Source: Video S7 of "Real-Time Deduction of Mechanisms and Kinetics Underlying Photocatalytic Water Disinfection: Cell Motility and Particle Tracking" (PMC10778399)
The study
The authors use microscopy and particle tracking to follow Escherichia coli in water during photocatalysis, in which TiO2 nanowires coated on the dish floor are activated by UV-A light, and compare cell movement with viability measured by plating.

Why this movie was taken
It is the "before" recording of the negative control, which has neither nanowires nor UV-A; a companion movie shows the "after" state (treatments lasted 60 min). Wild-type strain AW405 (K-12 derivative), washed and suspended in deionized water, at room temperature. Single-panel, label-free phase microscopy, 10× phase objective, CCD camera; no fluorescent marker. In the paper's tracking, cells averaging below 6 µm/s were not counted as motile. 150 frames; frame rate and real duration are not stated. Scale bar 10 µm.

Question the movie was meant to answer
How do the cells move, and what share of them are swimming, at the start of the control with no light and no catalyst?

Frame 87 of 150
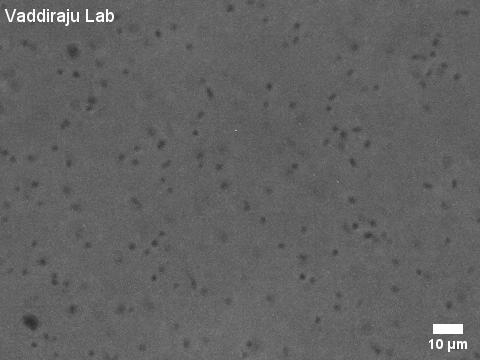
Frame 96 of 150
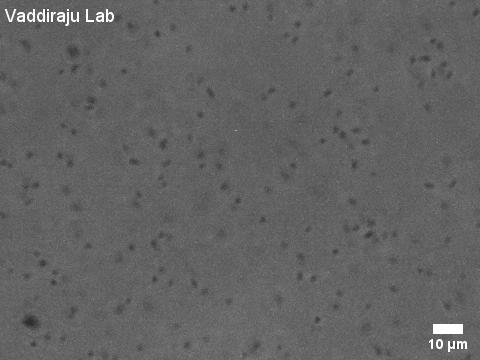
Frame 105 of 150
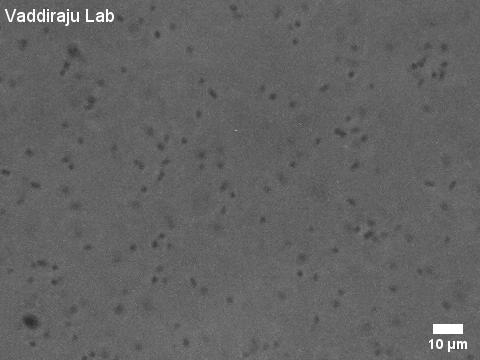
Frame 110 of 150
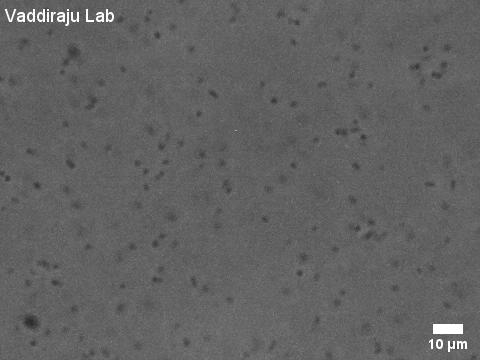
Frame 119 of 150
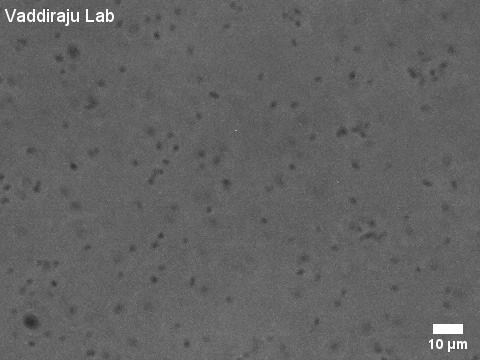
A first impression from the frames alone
A very slow but strikingly persistent mover that a speed cutoff would call non-motile. This cell moves left and slightly up through every sampled frame, covering roughly 9 µm in 64 frames (about 0.14 µm per frame by eye) without visible reversal, and appears slower toward the end. Still cells on either side do not share the drift. That pace is below the 0.2 µm per frame used in the notes and, on the uncertain 30 frames-per-second clock, below 6 µm/s. Such a cell would be scored as diffusing although its path looks propelled. It suggests a graded range of thrust, perhaps from low proton motive force or few flagella, instead of two clean classes. Weakened photocatalysis-treated cells could be missed the same way.

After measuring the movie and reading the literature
A slow bacterium that swims steadily straight
One slow E. coli cell in untreated water really does swim steadily in a nearly straight line, as do 11 of the 42 straight-swimming tracks in this movie at similar or lower speeds, but whether the authors' speed cutoff would miss it depends on a frame rate the paper does not give.

Two things cannot be tested here. The frame rate is unknown, so whether the authors' cutoff would exclude this cell is open. Flagella and motor drive cannot be seen, so why it is slow is open too.

The cell itself is real. It can be followed without a gap through all 150 frames and crosses the mid-right group instead of starting beside it. It covers 22.8 µm at 0.153 µm per frame, never goes backwards over any 10-frame step, and has a displacement exponent of 1.96. The field drifts by less than one pixel and six near-still neighbours do not follow it, although one neighbour (track 68) moves partly the same way. The largest of 200,000 simulated Brownian displacements was 6.9 µm. It slows only in the last 25 frames. Its contrast shows no trend that would suggest a steep climb in depth.

It is not unusual. Eleven of 42 straight tracks in this movie are slower than 0.2 µm per frame (6 of 34 or 17 of 50 with stricter or looser limits), and four other movies hold such tracks as well. One speed class describes straight tracks better than two in four of five movies; S8 goes the other way. So speed looks graded in this movie, not in every sample.

After UV-A plus TiO2 (S2), 0 of 119 tracks pass as straight, while 34 of 96 pass in the before-movie S1. With looser limits 1 to 4 of 119 pass in S2, all slow. One treated movie therefore gives no support to many weakened swimmers being missed, but does not exclude a few.

The paper averages frame-to-frame speed and gives no frame rate. This cell moves 0.198 µm per frame, below the cutoff only under about 30 frames per second. A related paper with the same camera model used 45, but it also reports 3-4 µm/s for non-motile cells, which would suggest a slower clock here. At 30 frames per second 48 of 82 diffusing S7 tracks would pass as motile. This is a compressed copy and the authors checked labels by eye, so no error in their counts is shown.

The five data figures and both supplementary figures show no speed distribution. Sorting tracks by displacement exponent as well as speed is in print, as are broad E. coli speed distributions. What is left is a count of slow straight swimmers: sound, but ordinary.

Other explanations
Brownian motion: excluded for this cell (22.8 µm against a 6.9 µm maximum in 200,000 simulations); under 0.01. Flow or stage drift: whole field and six near-still neighbours do not share it, though track 68 moves partly the same way; under 0.03. Several cells joined: gap-free, steps at most 1.34 px, same speed through the one crossing; about 0.02. A faster cell swimming steeply in depth: now tested. Its contrast changes by ln -0.08 from first to last third; among the 11 slow straight S7 tracks the median absolute change is 0.13 and 1 of 11 exceeds 0.3, against 0.11 and 1 of 31 for fast straight tracks. This is no sign of steeper climbing, but contrast is a coarse depth measure; about 0.04 for this cell. Body rotation or helical path for the 24-frame contrast swing: plausible, untested; no relation of swing frequency to speed over 40 straight tracks (rho 0.04). Cause of slowness (proton motive force, few flagella, wall drag): all untested.

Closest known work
Nearest: PMC6759568 (opened). P. aeruginosa tracks sorted by mean speed and MSD slope together, slope near 2 for directed and about 1 for Brownian. Same remedy; other species, 3D. PMC9973297 (opened; Lele group by its self-citations): same camera model at 45 frames/s and the same 6 µm/s cutoff plus a displacement threshold; non-motile cells reach 3-4 µm/s. Differs: 20x objective, antibiotics; slow straight swimmers not described in passages read. PMC6092124 (opened): broad E. coli speed distributions scaling with mean speed; DDM, not single tracks. PMC12423643 (opened): slow archaea needing smoothing to get speeds. PMC3917375 (opened): one to more than ten flagella per cell; about tumbling. Left as new: only the count of slow straight tracks in these movies.

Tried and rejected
Wobble frequency against speed as a measure of thrust: no relation (rho 0.04, p 0.80, n=40). Using diffusion to fix the frame rate: D of 0.0066 µm²/frame is 0.20 µm²/s at 30 and 0.30 at 45 frames/s, which only loosely bounds it. Without background subtraction the detector failed in S1 and S2; with it, 34 of 96 tracks in S1 (positive control) and 0 of 119 in S2 were straight. Subtraction partly removes stationary cells, so motile fractions are not compared. Main S7 gives 42 straight tracks, 11 slow, with and without subtraction; S8 drops from 8 to 6 slow. Claim that straight speeds always form one continuous range: withdrawn, since S8 prefers two classes. Claim that S2 holds no slow swimmers at all: narrowed, since looser limits pass 1-4 of 119, all slow. An earlier count of five still neighbours was corrected to six.

